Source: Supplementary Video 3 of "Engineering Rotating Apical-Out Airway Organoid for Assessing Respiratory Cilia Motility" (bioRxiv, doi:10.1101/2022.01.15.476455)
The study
The authors grow organoids from human bronchial basal stem cells in suspension without extracellular matrix, so that the ciliated apical surface faces outward. They develop video-tracking software to measure organoid motion and ask how it relates to cilia motility.

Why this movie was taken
It demonstrates the tracking method on one mature organoid (21-28 days of differentiation) embedded in 40% Matrigel. No drug treatment is mentioned; the donor is not stated. Transmitted-light colour video, no fluorescent marker. Left: raw video, with an ellipse masking the surroundings. Middle: the same video with tracked points; green lines are software-drawn paths of these points, not a stain. Right: time-synchronised plot of the organoid's instantaneous angular velocity (rad/sec) against time (0-5 sec). Points are re-chosen and traces are reset every 1 s, according to the caption, so a reset is a software step. The movie covers 5 s; no scale bar.

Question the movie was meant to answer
Does the embedded organoid move, in what way and how steadily, and do the software traces follow what is seen in the raw video?

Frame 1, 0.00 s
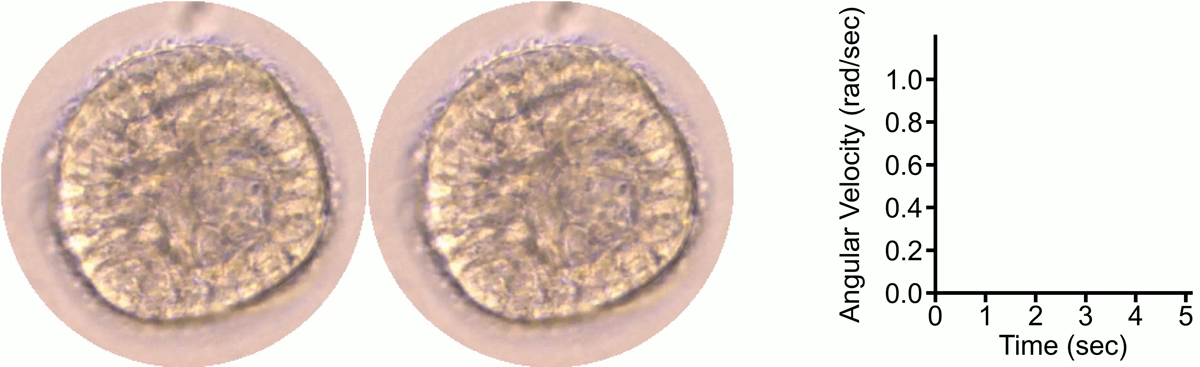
This organoid is a ball of human bronchial epithelium turned inside out relative to an airway: basal stem cells have given rise to a differentiated epithelium whose apical, ciliated surface faces the surrounding 40% Matrigel. Tall cells line the rim side by side, their long axes pointing outward as pale radial columns, while the middle looks crowded because transmitted light passes through many overlapping cell layers. A fine fringe on the outer surface, clearest along the upper and left edges and sparse along the smooth lower edge, is probably cilia, perhaps with mucus or debris caught among them.

In the airway, dynein motors bend each cilium many times a second, and the anchored epithelium drives mucus along. Here the sheet itself is free to react: cilia push on their surroundings and the body is pushed back. At this scale viscous drag dominates and inertia is negligible, so steady rotation needs continuous ciliary force that does not cancel around the ball. A net torque therefore reports how many cilia beat, how hard, and how well their directions align, set against the gel's resistance.

The epithelium looks intact and compact, but one still cannot show beating or rotation; no tracks or velocity values exist yet.

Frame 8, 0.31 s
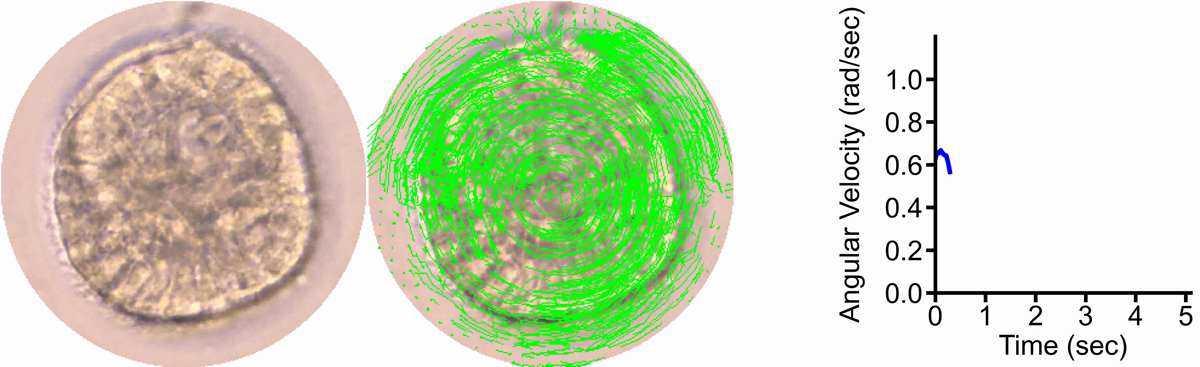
The organoid spins in place as one body, counterclockwise in this view: the rounded structure inside it swings from beside the centre to above it, and the angular contours of the rim turn with it, while a dark speck in the gel stays put. The traces form nested arcs around the organoid's middle, matching the raw motion, so ciliary forces leave a clear net torque and little net push. Individual cilia are not resolved, so they remain the inferred motor.

Turning this far without rebounding suggests the surface slips in a fluid or mucus-lined pocket, since gel bonded to it would twist and resist. The interior pattern also changes, so the axis may be tilted, bringing other cells into focus.

Plotted velocity holds near 0.65 rad/s, then dips to about 0.56, too briefly to indicate weakening cilia. That rate predicts only about 11° of turning; the tissue appears to turn several times more, so the plotted scale or playback time needs checking.

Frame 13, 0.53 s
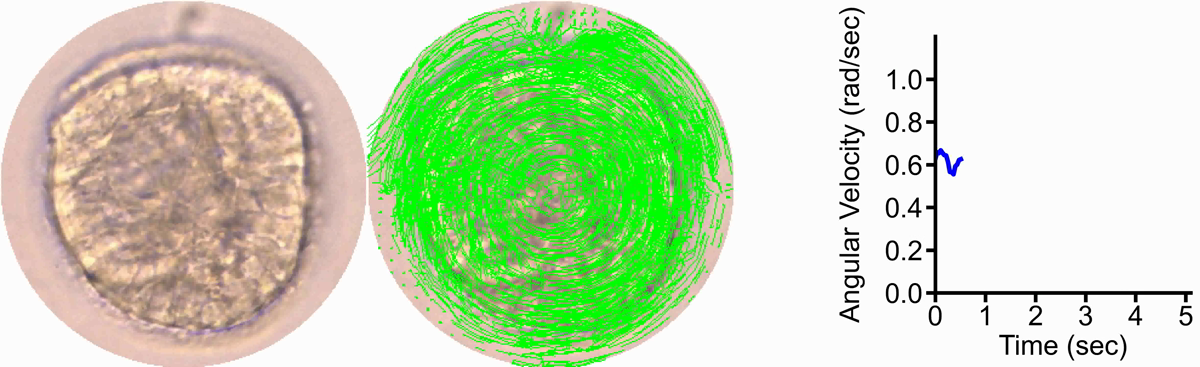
The organoid keeps turning counterclockwise, by about 70°, and plotted velocity recovers from about 0.56 to 0.62 rad/s. The tissue itself turned as fast through the dip as after it, so the dip probably comes from the tracking rather than from failing cilia or rising drag.

The rounded internal structure swings toward the left side and blurs, while columnar cells along the left rim descend. The structure's blurring supports a tilted axis that carries some cells out of focus, although in-plane motion dominates and the traces fill into denser arcs around the same centre.

A flatter stretch of epithelium now faces the top, leaving a pale crescent beneath a rounded outer boundary. That boundary bulges outward as the rim's corner passes beneath it, so it belongs to the organoid and is probably its own outline seen out of focus, not the wall of a pocket in the gel.

The plotted rate predicts only about 8° of turning here, so the direction and continuity of rotation are more trustworthy than the plotted scale.

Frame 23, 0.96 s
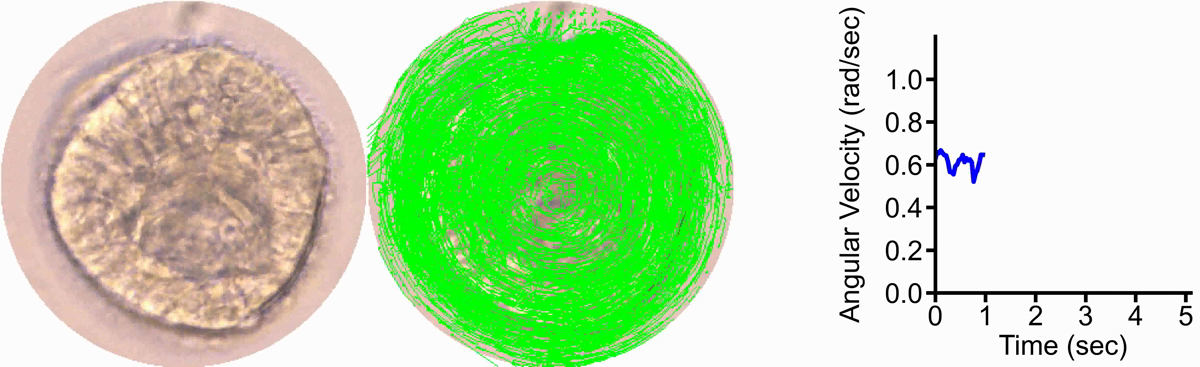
The organoid keeps turning counterclockwise without stalling or rebounding: a corner on its upper-left rim travels down the left side and past the bottom, about 140° in all. The beaded fringe travels with the tissue, from the lower edge to the upper right, so it is attached to the apical surface as cilia or clinging mucus. It leaves other edges smoother, hinting at patchy ciliation.

The outer boundary at the upper left shifts in and out with the rim beneath it, which favours out-of-focus tissue over the wall of a pocket. The dark speck in the gel still does not move, so the shear between turning cells and resting gel must lie in a layer of fluid or mucus too thin or too clear to see here.

The rounded interior structure swings below the centre and sharpens, revealing elongated cells at its border and a ring-shaped inclusion, as a tilted axis would allow; it may be a small lumen.

Plotted velocity dips to about 0.52, then returns to 0.65 rad/s, but the tissue shows no matching pause, so tracking noise could contribute. The plot predicts only about 15° of turning, again roughly tenfold too little.

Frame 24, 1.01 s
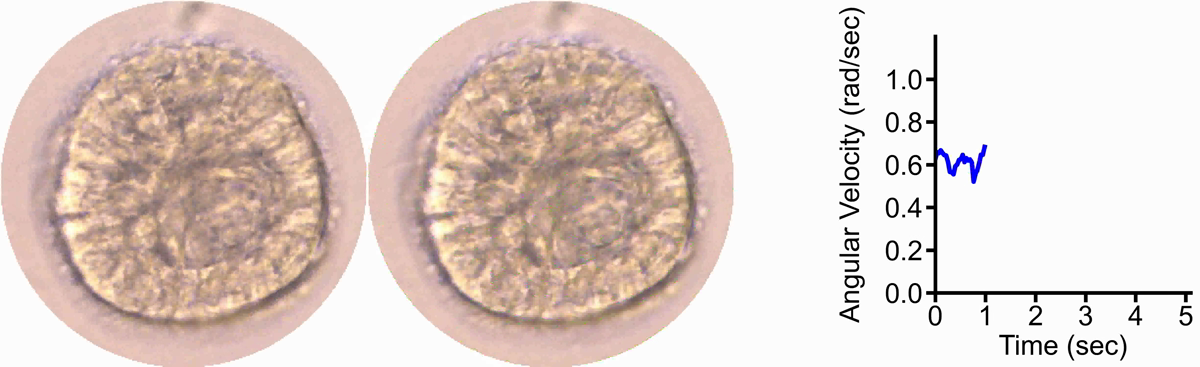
The organoid keeps turning counterclockwise as one body: the rounded interior structure and the corner on the rim both swing from the bottom toward the lower right by a similar angle, roughly 40°. The loss of every trace is the scheduled one-second software reset. The raw tissue shows no pause or rebound, so ciliary torque is probably being sustained.

The beaded fringe also advances, now covering more of the top and upper left, as expected for cilia or mucus attached to the apical surface. A rounder, sharply focused stretch of epithelium now occupies the upper left, and the blurred second outline there has gone, as expected if that outline belongs to the flatter stretch that has turned away.

Plotted velocity climbs to about 0.69 rad/s, its highest so far, but predicts only about 2° here. Until now the tissue has advanced by about 7, 14 or 21° per displayed frame, as if one to three recorded frames of equal turning separate each displayed pair; a 40° step coinciding with the reset is therefore probably a longer display skip, not a burst of stronger ciliary beating.

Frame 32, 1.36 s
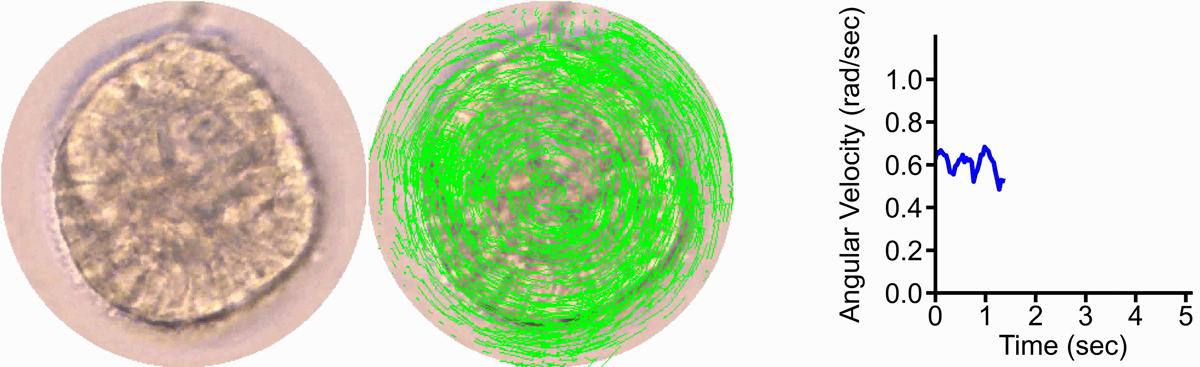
The organoid completes roughly one full turn since about 0.31 s. In this interval the rim's corner climbs from the lower right to the top, about 115° counterclockwise, and the rounded interior structure also returns above the centre. Ciliary torque has therefore probably carried the whole epithelium around without reversal, which a bonded elastic gel would hardly allow.

The pale second outline returns at the upper left along with the rim's corner and follows its contour, again as out-of-focus tissue would. The interior structure blurs on the way, as wobble or a tilted axis would cause.

Plotted velocity falls from 0.69 to about 0.48 rad/s, then edges up, a swing of some 30%. The tissue shows no such slowing: its steps remain near-whole multiples of about 7°, as at a constant turning rate, so the dips are more likely noise in the tracking than fluctuating ciliary beating or drag. One turn per second is about 6 rad/s, again some tenfold above the plot.

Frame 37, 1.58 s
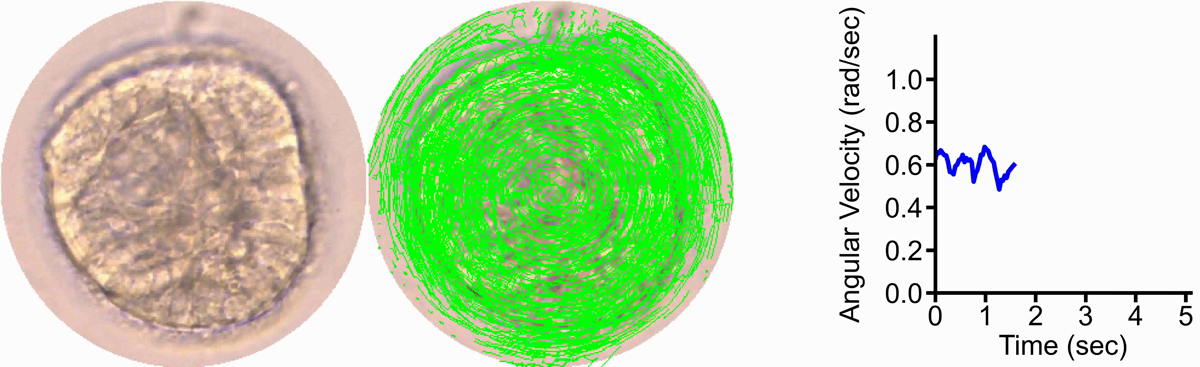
The organoid carries on turning counterclockwise with no reversal. The corner of its rim swings from the top to the left side, about 70°, and a short dark bar inside it moves left while tipping from upright to nearly flat. Rim and interior turn together, so the epithelium behaves as one stiff body passing on the torque probably supplied by its cilia.

A flatter stretch of rim again faces the top beneath the blurred second outline, as at 0.53 s. This repeat after about one second supports a steady turn rate; since the same cells bring the outline back, it is probably a lower or higher part of the same surface. The interior blurs, then a large angular outline sharpens on the left, perhaps a fold or the edge of an internal cavity brought into focus by a tilted axis.

Plotted velocity recovers from about 0.52 to 0.60 rad/s, arguing against failing cilia, yet predicts only 7° of turning. The tissue advances in unequal steps, which probably reflect video timing rather than pauses in beating.

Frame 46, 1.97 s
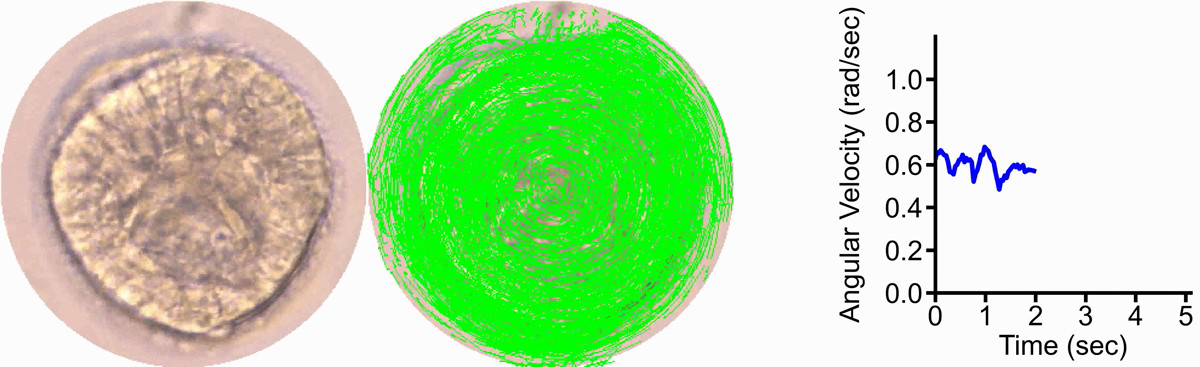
The organoid keeps turning counterclockwise. The corner of its rim travels from the left side to the bottom, about 120°, and the rounded interior structure follows from left of centre to below it. The interior sharpens again to show elongated border cells and the ring-shaped inclusion, while the beaded fringe returns to the upper right, all much as at 0.96 s but about 12° short of that pose, so one turn takes slightly more than a second. The same cells returning to focus after one turn suggests a stable, slightly tilted axis rather than random tumbling, so the net torque, probably ciliary, keeps a steady direction.

Plotted velocity stays between about 0.60 and 0.57 rad/s. One turn earlier, near this orientation, it dipped to 0.52, so that dip was not tied to the body's orientation, which further favours tracking noise. The plot predicts only 13°, again about tenfold too little.

Dense circular traces follow the tissue, but some extend into the gel, where the speck stays still. Just outside the rim the points may be following the blurred edge that moves with the epithelium; farther out they are probably mistracked.

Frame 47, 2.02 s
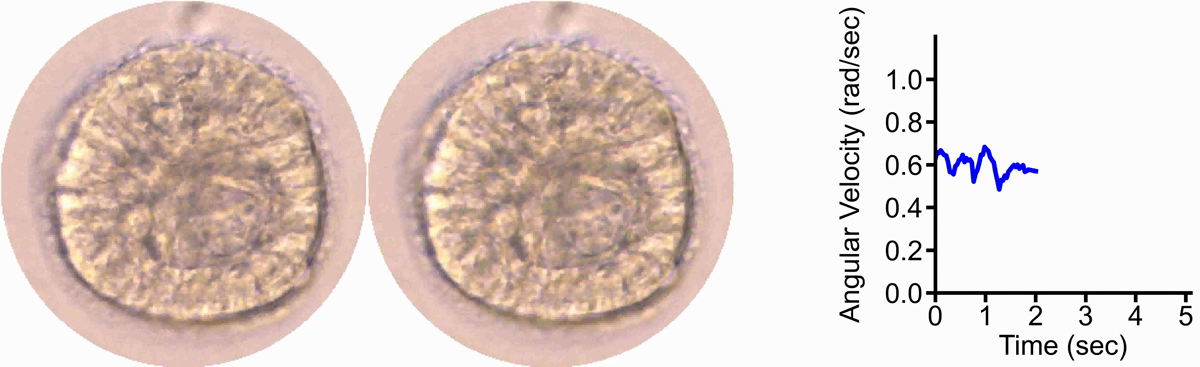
The organoid keeps turning counterclockwise, with no sign that its drive is fading. The rounded interior structure swings from below the centre to the lower right, and the rim's corner moves the same way by roughly 40°. That is more than one turn per second allows in 0.05 s and equals the jump at the previous reset, so a skip in the display remains likelier than a burst of beating.

Traces vanish at the scheduled reset. The uncovered epithelium comes within about 12° of its pose at 1.01 s: the beaded fringe again spans the upper left and top, and the same cells are in focus. This repeat supports a stable axis and a period slightly over one second, hence a lasting net torque, probably ciliary.

Plotted velocity stays near 0.57 rad/s, whereas it peaked at 0.69 near this same pose, so neither orientation nor the tissue's pace accounts for its earlier fluctuations.

Columnar cells span from the right rim toward the interior structure's curved border, which probably lies on their basal side.

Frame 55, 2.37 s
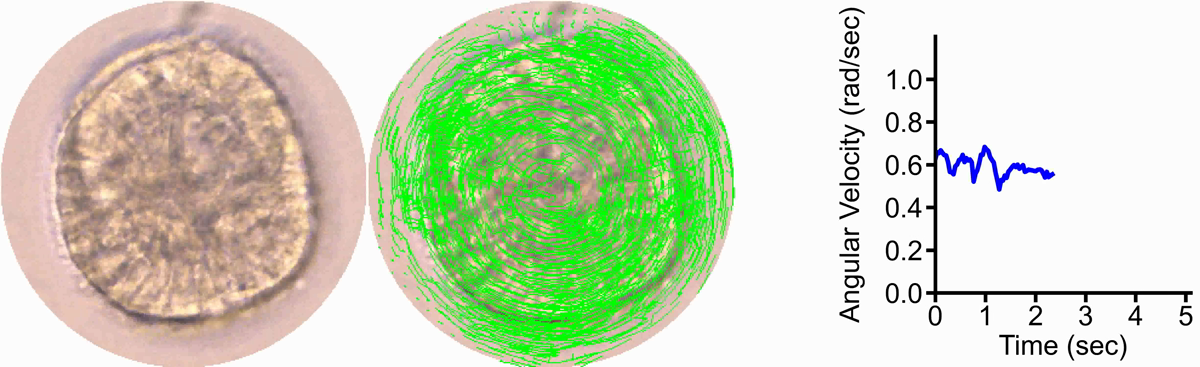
The organoid turns about another third of a turn counterclockwise and nearly returns to its 1.36 s pose, stopping about 12° short, so a second comparable cycle again takes slightly over one second. The corner of its rim climbs from the lower right to the top, and the blurred interior structure swings from the lower right to the upper right of centre. The short dark bar stands upright, and the pale second outline reappears along the upper-left rim.

Such repeatability points to a lasting asymmetry in the epithelium, probably stable ciliary beat directions. In airway epithelium generally, neighbouring cilia beat with a slight phase shift, as a metachronal wave (PMC9680496); many such strokes would probably sum to a nearly constant force, which could explain smooth rotation without visible jerks from single strokes.

Plotted velocity stays near 0.54-0.58 rad/s, without the fall to 0.48 seen near this pose one turn earlier, although the tissue turned equally fast both times. It predicts only about 11° of turning, still tenfold too little.

Traces are smoothly circular inside the tissue but jagged beyond the right rim, where points may jump as the uneven edge passes; near the stationary speck they barely move.

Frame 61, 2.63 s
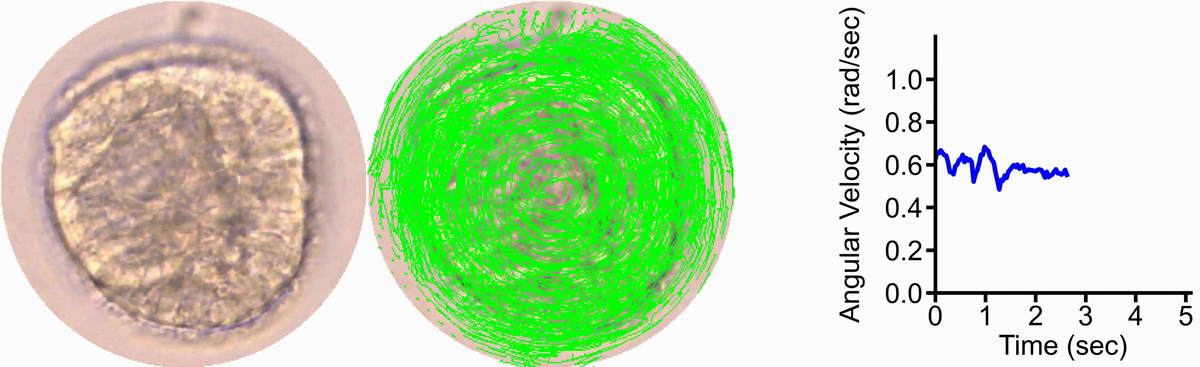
The organoid keeps turning counterclockwise, about 75° here, and nearly reproduces its 1.58 s pose. The corner of its rim swings from the top to the left side, and the short dark bar tips from upright to almost flat. The flatter stretch of epithelium again faces the top, with the blurred second outline running parallel to it.

The large angular outline sharpens on the left just as it did one turn earlier. It is therefore probably a fixed feature, perhaps a fold or the basal border of the rim's cells, entering focus each turn; a contraction or passing deformation would be less likely to recur so exactly. The epithelium seems to carry its ciliary torque as a nearly rigid body.

Plotted velocity has stayed within about 0.54-0.60 rad/s since 1.6 s, steadier than its earlier range of 0.48-0.69. Because the tissue's cycle has barely changed, this need not mean that beating became steadier. The plot still predicts only about 8°. Traces cover more of the surrounding gel, whose speck stays put, so mistracking there remains likely.

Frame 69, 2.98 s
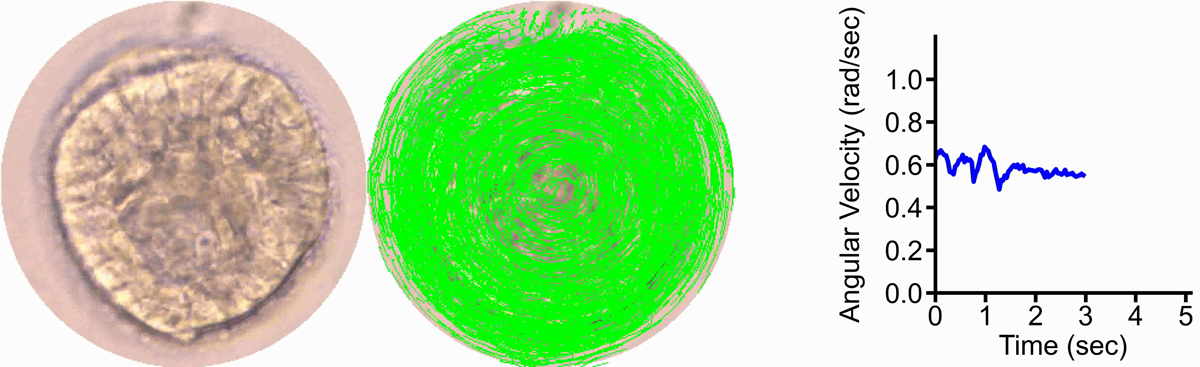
The organoid keeps turning counterclockwise, and its third pass through this part of the cycle ends about 14° short of its 1.97 s pose and 27° short of that at 0.96 s, as a period slightly over one second predicts. The corner of its rim swings from the left side to the bottom, about 110°, and the beaded fringe returns to the upper right. The lasting net torque, probably ciliary, still shows no visible decline.

The interior structure moves from left of centre to below it and sharpens again, as a stable tilted axis predicts. The ring-shaped inclusion now shows a dark spot in a pale surround, about as wide as the neighbouring elongated cells. It is therefore more likely a single cell or vacuole than the small lumen I suggested.

Plotted velocity stays near 0.56 rad/s, predicting about 11°, whereas the tissue turned at nearly 6 rad/s. A discrepancy this consistently near tenfold suggests a scaling problem more than fluctuating mistracking, since the plot's clock keeps pace with the movie.

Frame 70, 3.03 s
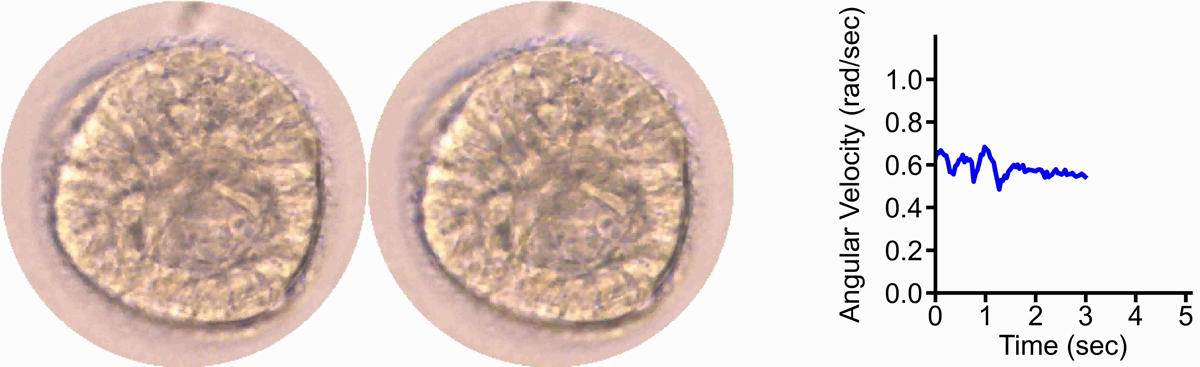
The organoid keeps turning counterclockwise as one body and again approaches its poses of 1.01 and 2.02 s, now about 26° and 14° behind them, so its net torque, probably ciliary, still holds its size and direction. The corner of its rim and the dark-centred ring-shaped inclusion both swing from the bottom toward the lower right by roughly 40°. This shared turn shows a coherent epithelium without visible shear between rim and interior.

The beaded fringe again spans the top, while the right rim is smooth and sharply edged, so patchy ciliation or patchily clinging mucus travels with the same cells. A pale curved bar beside the inclusion is now crisp, probably an elongated cell or a cleft at the interior structure's border.

Traces clear at the scheduled reset. The same 40° step has accompanied every reset although the body's orientation at the reset has slipped each time, so it belongs to the display rather than to faster turning in one orientation. Plotted velocity, steady near 0.55 rad/s, shows no such burst.

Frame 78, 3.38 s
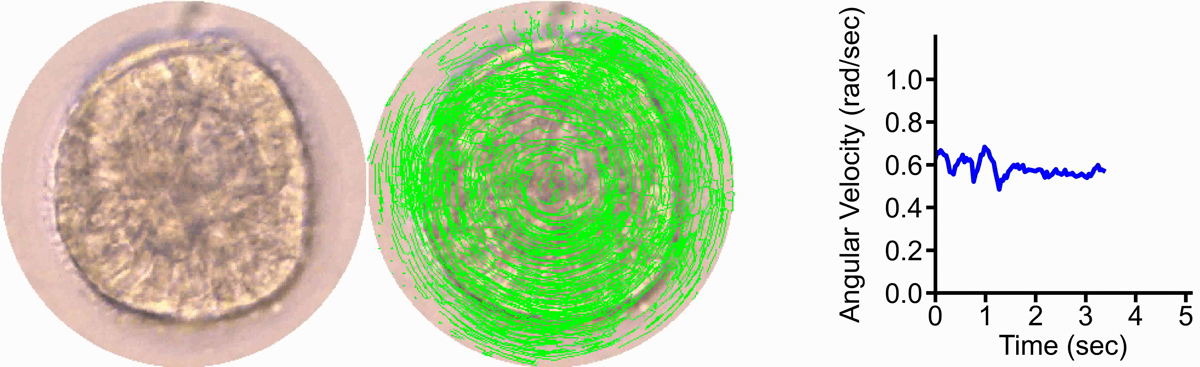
The organoid turns about 115° more counterclockwise and comes near its 1.36 and 2.37 s poses for a third time, roughly 25° and 13° behind them, so the net torque, probably ciliary, persists. The rim's corner climbs from the lower right toward the top, and the pale second outline starts to reappear beside it. The interior structure swings to the upper right of centre and blurs, as a stable tilted axis would cause.

The beaded fringe moves from the top to the left side with the epithelium, showing again that it is attached to the surface rather than suspended in the gel.

Within the tissue, newly drawn arcs are short near the centre and longer toward the rim. That is expected when tightly joined cells turn as one body at a shared angular rate; migrating or shearing cells would distort the pattern.

Plotted velocity rises from about 0.54 to 0.60, then eases to 0.57 rad/s. This differs from earlier passes near the same pose and matches no surge in the tissue, so it is not evidence of changed beating.

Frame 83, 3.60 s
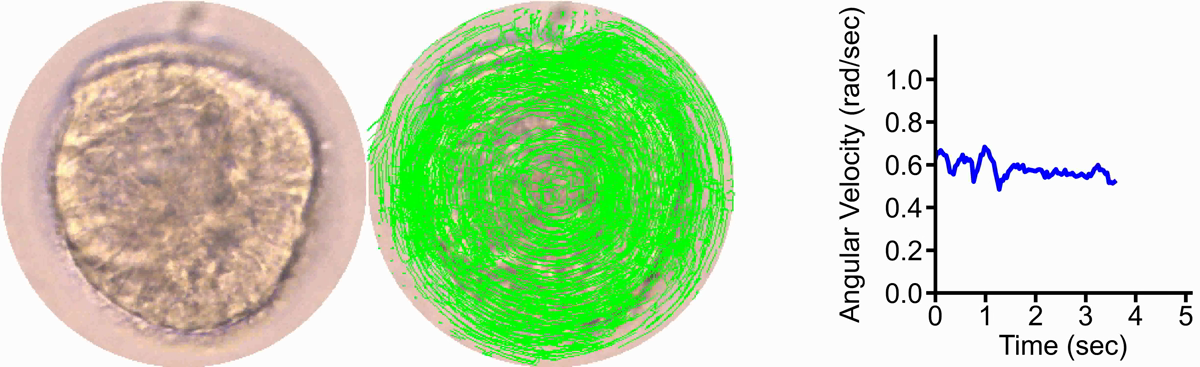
The organoid keeps turning counterclockwise, roughly 70° here, and comes within 20-27° of its 1.58 and 2.63 s poses, so the net torque, probably ciliary, has not run down. The short dark bar tips from upright to nearly flat, the corner of the rim swings to the upper left, and the blurred second outline broadens beside it, keeping pace with the rim.

A dark radial notch, probably a cleft or boundary between neighbouring columnar cells, travels down the left rim and keeps its form. That is expected of cells held together by junctions while the whole epithelium rotates; cells sliding past one another would probably distort it.

Plotted velocity drops from about 0.57 to 0.52 rad/s, its lowest since about 1.3 s, without any stall in the tissue. A similar pose gave about 0.60 at 1.58 s, so this dip is no good evidence for weaker beating or pose-dependent drag. The plot predicts only about 7° of turning, again tenfold too little.

